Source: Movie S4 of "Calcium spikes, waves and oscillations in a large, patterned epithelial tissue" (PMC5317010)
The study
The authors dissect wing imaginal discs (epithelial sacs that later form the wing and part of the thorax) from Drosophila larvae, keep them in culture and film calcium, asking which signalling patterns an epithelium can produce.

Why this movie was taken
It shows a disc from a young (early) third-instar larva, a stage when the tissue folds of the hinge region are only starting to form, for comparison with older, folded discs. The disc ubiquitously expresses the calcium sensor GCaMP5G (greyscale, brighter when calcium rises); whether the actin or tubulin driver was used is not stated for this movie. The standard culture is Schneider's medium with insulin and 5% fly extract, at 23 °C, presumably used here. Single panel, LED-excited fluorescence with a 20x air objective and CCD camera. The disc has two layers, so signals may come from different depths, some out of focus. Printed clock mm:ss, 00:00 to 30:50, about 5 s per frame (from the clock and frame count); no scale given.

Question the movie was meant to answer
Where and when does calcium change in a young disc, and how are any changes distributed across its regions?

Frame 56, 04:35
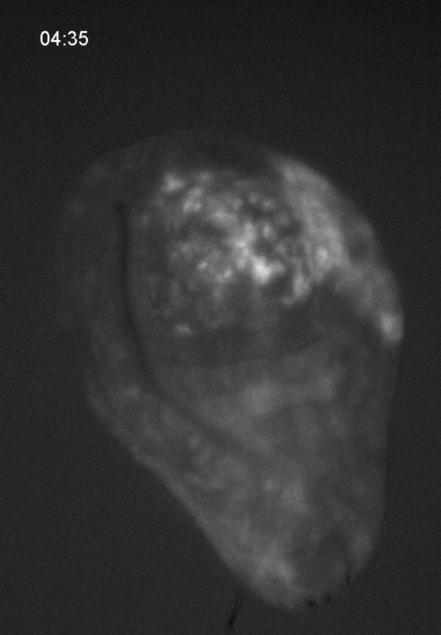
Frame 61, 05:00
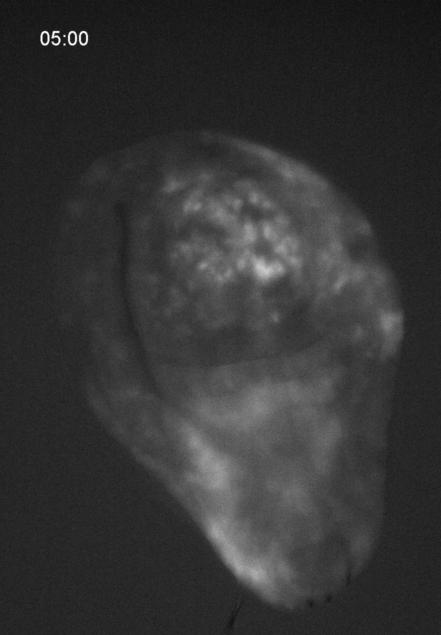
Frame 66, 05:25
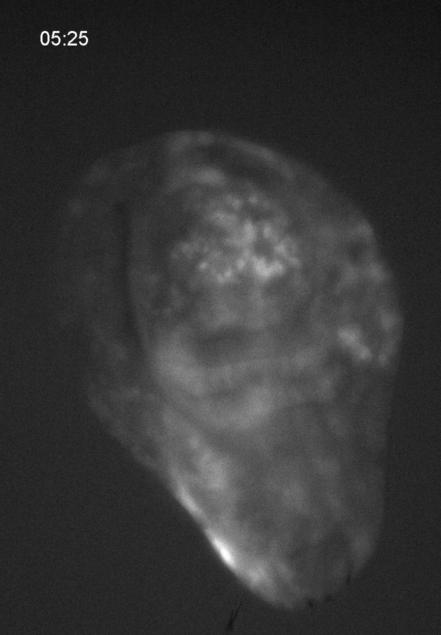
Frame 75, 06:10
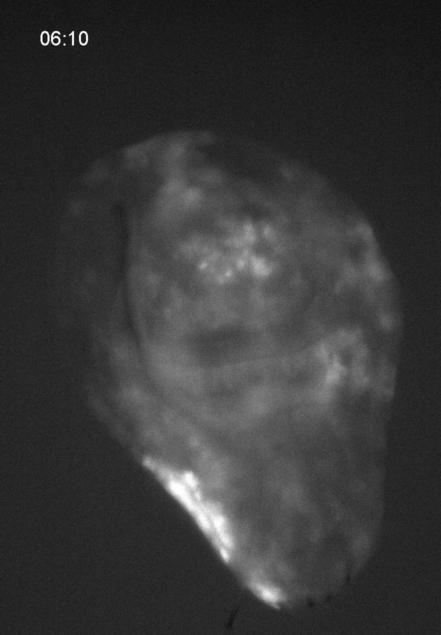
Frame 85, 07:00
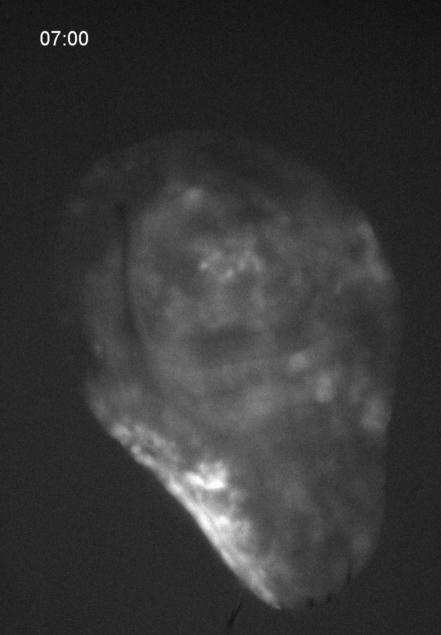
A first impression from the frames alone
Each smooth notum wave is followed at a similar delay by a cell-scale flare at the same margin site, which may be where one layer ignites the other. The smooth wave starts in the central notum at 04:20 and 17:00. Margin cells near the tip flare at about 05:05-05:15 and by 17:45, at almost the same place and after roughly 45-55 s. The first flare grows into the large mottled notum wave. The second moves hingeward and dies. Established anatomy: the peripodial and columnar layers are continuous at the disc margin. Inference: a peripodial wave could enter the disc proper there, and success would depend on how ready the columnar neighbours are. The notes describe both flares but do not propose triggering across layers.

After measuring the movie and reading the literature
Smooth notum calcium wave precedes an edge flare
In one cultured young fly wing disc, both blurred calcium waves that crossed the future thorax (2 of 2) were followed about half a minute later by a sharp flare in nearly the same edge cells; the first grew into a large wave and the second faded, but the film cannot show whether the signal passed from one cell layer to the other.

The wing disc is a flattened sac: a thick columnar sheet faces a thin squamous one, the peripodium, and they join at the rim. The finding is that a smooth, out-of-focus wave over the notum is followed by a sharper flare at one rim site, perhaps where one sheet ignites the other. The test that would settle this, depth-resolved imaging, cannot be done on a widefield film.

The observation holds in 2 of 2 smooth waves, in one disc. The wave starts in the central notum at frames 53 and 204-205 and spreads in a similar pattern. It passes just inside the left rim at frames 56 and 208; rim cells exceed the flare threshold from frames 61 and 213. The lag is 25 s by that measure, 40 and 30 s by the time of the sharp jump. The second flare lies 93% inside the first. The site crosses threshold once more, when a hinge wave arrives. Random timing would match this in about 1-3% of trials, with a window chosen afterwards.

In cycle 2 the flare lasts 15-30 s at six rim points while nearby smooth tissue stays raised about 95-125 s, so it is not simply smooth-wave brightness; cycle 1 merges with the next wave and cannot test this. The first flare continues without a gap into the large mottled wave; the second weakens and stops.

Several results count against the larger claim. Rim cells first ramp with the smooth wave. The speed contrast disappears in cycle 2 at the higher threshold. In Movie S3 the left rim rises after 3 of 3 sweeps, largely as the sweep front, but a brighter second peak follows only 1 of 3. Readiness is not a simple switch: the failed event followed ten quiet minutes, and the same cells fired strongly soon after.

A relay into a distinct rim band is my leading account (about 45%). The main rival, one peripodial wave seen edge-on in small rim cells, is close (about 35%). Ignition of the columnar sheet is untested (about 30%).

The source paper treats pouch, notum and peripodium as separate starting regions; Fig S2E maps a peripodial wave from near the notum tip. Neither that, Figs 1, 2, 4, S1, nor the passages read describe this flare. Eight literature searches gave no match. This is a lead from two events, not a result.

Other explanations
1. Same peripodial wave in margin cells that are seen edge-on, in focus, small and slow; no layer transfer: about 35%. For: edge traces ramp with the smooth wave before the jump in both cycles; the flare adjoins the brightest part of the front; S3's crisp left-edge signal is largely the sweep front; speed contrast is not robust. Against: the later jump, and 15-30 s width against 95-125 s nearby in cycle 2.
2. Shared upstream trigger (tip region, tension at the attached thread, bath ligand): about 12%. For: peripodial waves are said to start near the notum-peripodium junction and Fig S2E maps one from near the notum tip. Against: here the smooth onset is central and comes first in 2 of 2.
3. Coincidence of independent oscillators: about 8%. For: n = 2. Against: p about 0.007-0.03, post hoc window.
4. Image artefact: under 2%.

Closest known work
Nearest: PMC5317010 (opened; source). Same: this movie, peripodial waves, notum-peripodium junction as a start site, faster peripodial speed. New here: the order and lag of smooth wave then margin flare in 2 of 2 waves of one disc, with growth in one and failure in the other.
PMC4980486 (opened at keyword passages): slow IP3R-mediated wing-disc waves after mechanical stress, 0.76 um/s in vivo; keyword passages contain nothing on peripodium or disc margin.
PMC8601605 (opened at keyword passages): initiator and standby cells decide spike versus wave in the pouch; a possible frame for failed versus growing flares; peripodium appears only in the schematic.
PMC8330916 (abstract only): innexins couple germline and follicle cells and alter calcium; layer coupling, but not disc waves.

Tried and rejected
Repeated frames or drift: rejected. Flare as plain smooth-wave brightness: weakened by cycle 2 kinetics but not rejected, since the edge ramps with the smooth wave first. Cycle 1 kinetics as a test: not usable, merges with the mottled wave. Simple readiness/refractoriness: counts against it. Speed as a layer marker: holds at half level in 2 of 2, fails at the higher threshold in cycle 2. Right margin as control: uninformative, no exposure at sampled points. Frame-125 central rise as a third smooth wave: small patch, rejected. Movie S3 as a clean repeat: partial only.

